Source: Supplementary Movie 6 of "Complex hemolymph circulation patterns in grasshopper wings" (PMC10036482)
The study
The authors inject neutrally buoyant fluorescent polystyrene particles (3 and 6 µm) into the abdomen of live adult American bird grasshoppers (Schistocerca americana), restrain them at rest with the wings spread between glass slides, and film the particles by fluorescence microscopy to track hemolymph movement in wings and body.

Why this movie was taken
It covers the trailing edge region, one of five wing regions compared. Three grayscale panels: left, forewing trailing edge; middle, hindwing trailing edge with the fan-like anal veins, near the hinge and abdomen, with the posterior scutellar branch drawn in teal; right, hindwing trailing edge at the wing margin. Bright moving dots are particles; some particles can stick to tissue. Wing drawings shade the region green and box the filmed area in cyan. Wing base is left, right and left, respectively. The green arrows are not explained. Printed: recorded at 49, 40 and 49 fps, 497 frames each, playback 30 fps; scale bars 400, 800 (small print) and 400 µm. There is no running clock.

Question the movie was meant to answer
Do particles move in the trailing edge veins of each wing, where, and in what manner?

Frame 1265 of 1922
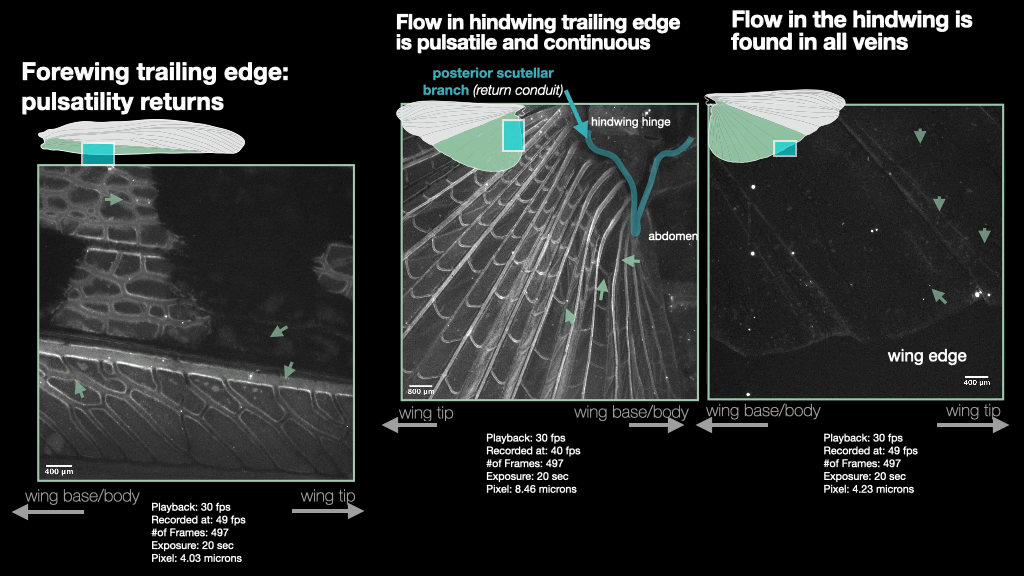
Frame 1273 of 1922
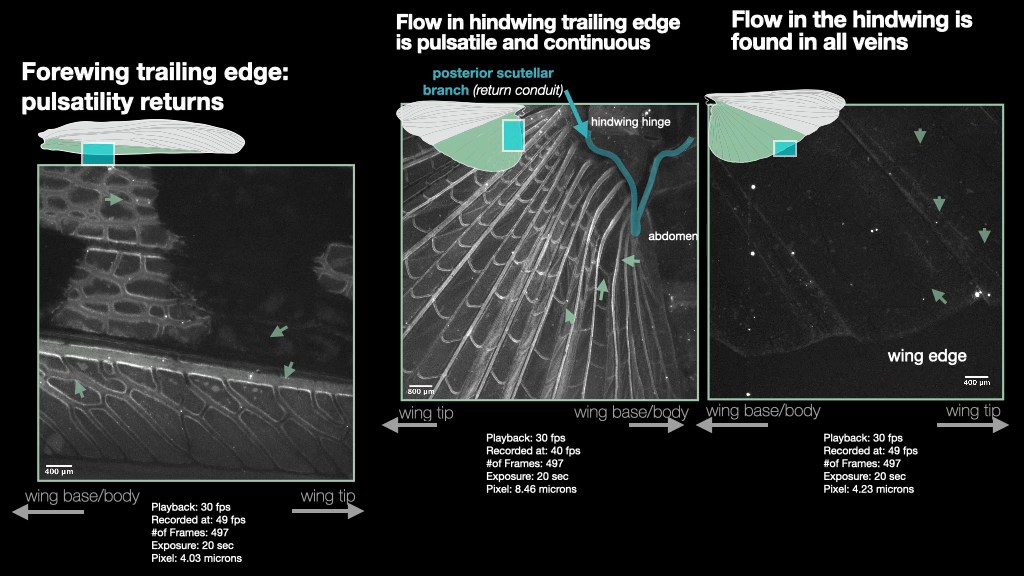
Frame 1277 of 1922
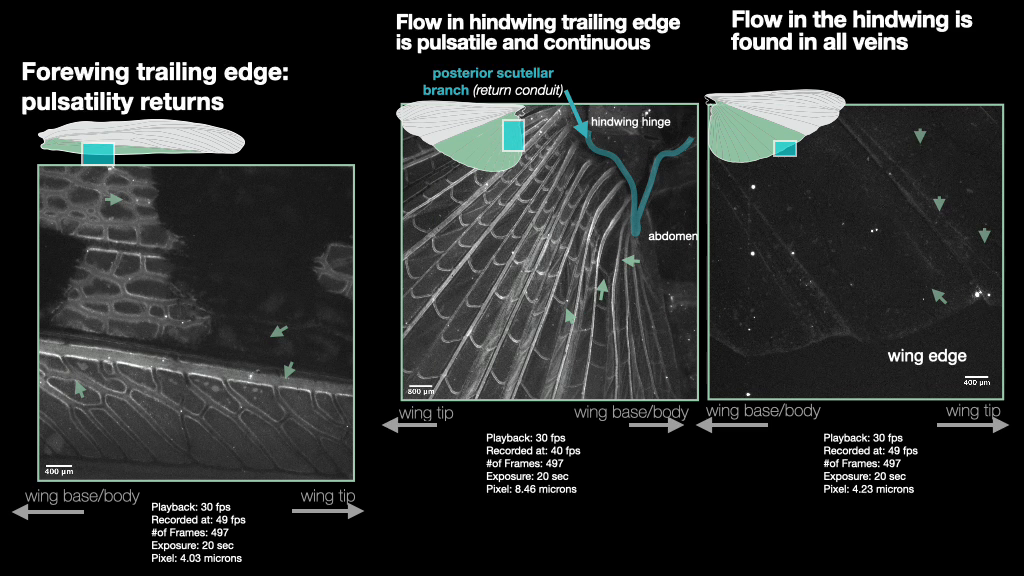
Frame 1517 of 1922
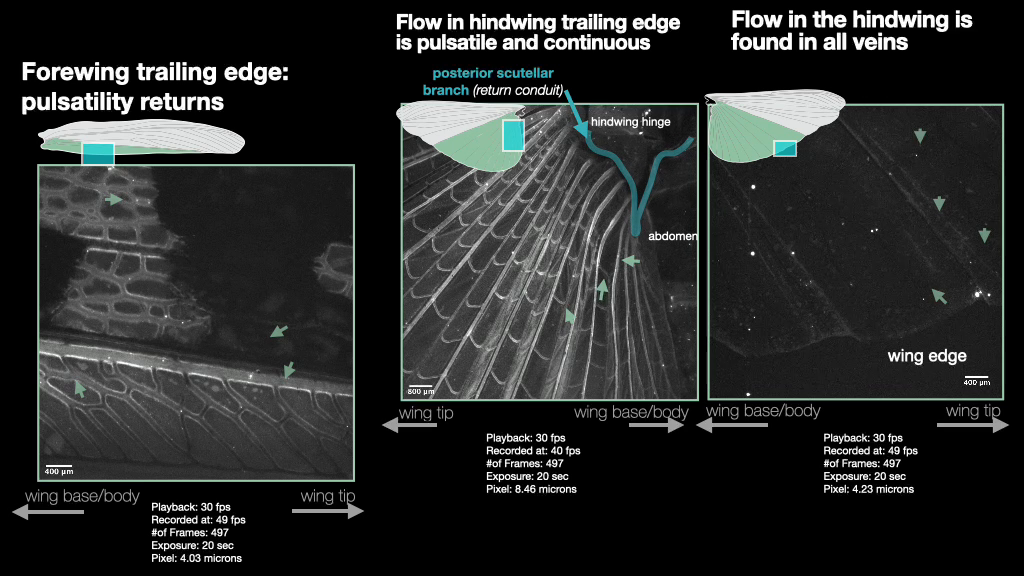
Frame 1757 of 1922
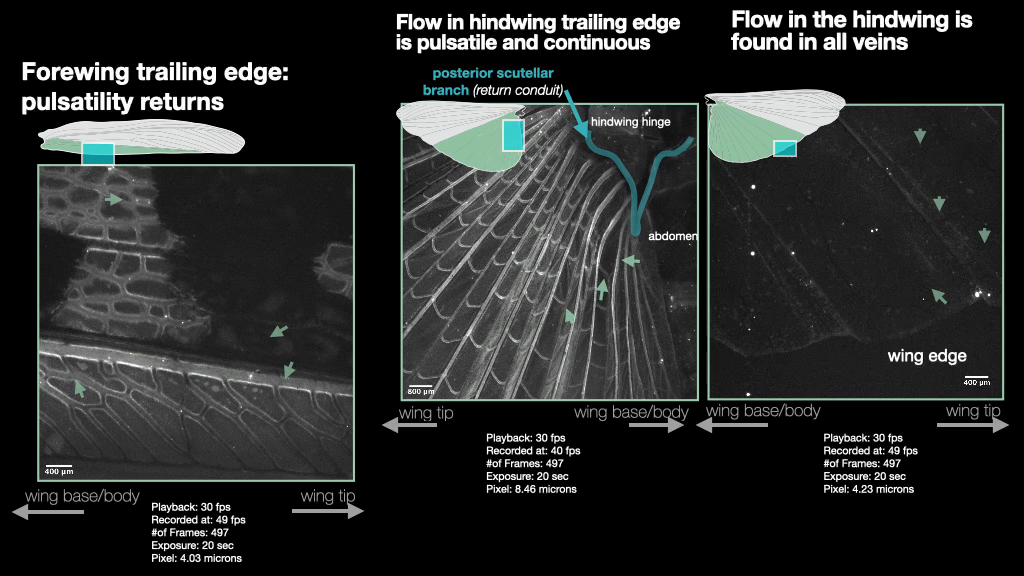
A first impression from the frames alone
Anal veins of the return fan carry blood both toward and away from the hinge under what looks like one beat. Seen: one particle crosses to a neighbouring vein and surges toward the hinge, and a second advances hingeward on much the same beat. Farther out, one particle drifts about 0.45 mm away from the hinge and then turns into a cross vein; another takes a cross vein and steps away from the hinge. Known: the trailing edge is usually treated as the return side, drained by suction from the wing heart. Inference: one suction source pulling on some veins could draw blood down a neighbouring vein and round through cross veins, so a single pump drives small circuits inside the fan. This would make the fan an exchange network as well as a drain. The outward group is only two particles, and their phase was not measured precisely.

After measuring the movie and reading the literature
Wing-fan blood zigzags outward and homeward on one beat
In the fan of one grasshopper's hindwing, five tracked particles (two moving away from the body in a long vein, three making their way home) step on the same half-hertz beat. Every cross-vein step counted goes toward the rear edge, so the picture looks like a zigzag through staggered junctions, not a set of small loops.

What could not be tested comes first. No pump was filmed with these tracks, no other movie covers this field, and only five particles in one animal could be tracked well. Cause and generality are therefore open.

The hindwing fan is usually described as the drain of the wing: blood runs down long anal veins to a return cord and is drawn out by a wing heart. The first reader noticed particles there travelling away from the hinge. That is real. In the live part of the middle panel (file frames 1273-1805), without image drift, three of five particles make net progress home (A, B, E), while two move outward inside long veins, 0.46 mm (C) and 0.41 mm (D), before turning into a cross vein. A also seems to move briefly outward, with weak signal, in the vein D uses. These are not recoil strokes: C and D moved outward on all seven beats they spent in long veins.

The timing, which the reader had not measured, holds. Five of five share a 0.51 Hz beat, with speed peaks within about 0.3 s over six beats. Outward and hingeward particles correlate at 0.46-0.75 near zero lag and anticorrelate when shifted. C is the weakest and has one extra peak; the faint sixth track shows no beat.

The proposed small circuits fare less well. A loop confined to neighbouring veins needs some cross-vein flow forward. Nine of nine cross-vein steps in the fan, and twelve of twelve in three other hindwing fields, go rearward. The simpler reading is a staircase: blood steps rearward across the ladder, and in each long vein runs inward or outward to the next exit. One direct check agrees. In D's vein the exits lie 14 px outward and 22 px hingeward of its entry, and it took the nearer. The other veins were judged by eye. A circuit model of fly wings likewise gives reversed flow in part of a long vein beside a cross vein.

Much of this is already drawn by the authors. Fig. 3d has outward arrows in fan long veins, rearward arrows in cross veins, and hingeward arrows at margin and base; the text allows alternative directions at junctions. Left over are the shared beat of the two directions, and outward runs this near the hinge, where panel x draws only two hingeward paths. Figs 1, 2, 4 and 5 do not show phase.

So: a correct observation, a sound "one beat" inference, an unsupported "small circuits" inference, and a modest addition to a published map.

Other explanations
(1) Small circuits inside the fan (the first reader's wording): about 7%. For: both directions in phase. Against: 0 of 5 good particles closes a loop, and 0 of 21 hindwing cross-vein steps goes forward. The tracer is sparse, so rare forward steps are not excluded.
(2) Some anal veins are outflow veins fed from the base: about 13%. For: A (weakly) and D go outward at two places in one vein, and Fig. 3d draws outward arrows in the front veins of the fan. Against: both entered that vein by a cross vein, and nothing was seen entering it from the hinge. It can coexist with the staircase.
(3) Brief recoil or tidal motion: about 3%. Against: C and D moved outward on all 7 long-vein beats without return.
(4) Particles outside the lumen, drift or splicing: about 2%. Against: paths follow veins, registration is zero, and opposite movers share a beat.
Driver: suction by the wing heart is established for the return side, but body pressure or breathing would give the same synchrony. No pump was filmed with these tracks, so "one suction pump" is untested.

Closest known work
PMC10036482 (source, opened): Fig. 3d plots both directions in fan long veins and rearward cross-vein flow. Left over: beat-by-beat synchrony, and outward runs in the basal patch drawn as hingeward only.
PMC10986936 (opened, passages): circuit model of the fruit-fly wing; a cross vein makes part of the neighbouring long vein flow from base to edge, against its direction without the cross vein. Same principle as the outward steps; differs in being simulated, in another insect, with no beat. It cites Arnold 1964 for cross-network flow from edge to base.
PMC11352024 (opened, passages): the same approach, cross veins divert flow between parallel veins; steady state.
PMC8444497 (abstract opening only): tidal flow in lepidopteran wing veins; a different mode.
PMC6122984 (abstract opening only): pupal fly wing hearts pulse hemolymph through veins.
Arnold (1964) itself was not accessible and may already show this.

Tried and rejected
Lower-threshold projection to find more particles: only the same tracks in the wing, so no denser map is possible. Track F: late part is noise and it shows no shared beat. Loop and freeze check: the panels play in turn, so panels cannot be compared in phase. In Movies 5 and 6 right, repeated passes are replays of one clip and were counted once. The Movie 4 projection has a poor background, so only tracked segments were used; its long-vein boxes mixed particles and were dropped. The junction profile of a check gives spurious peaks where the overlaid green arrow and neighbouring veins lie (about y 283-299) and was used only around D. A profile of every vein was not made.

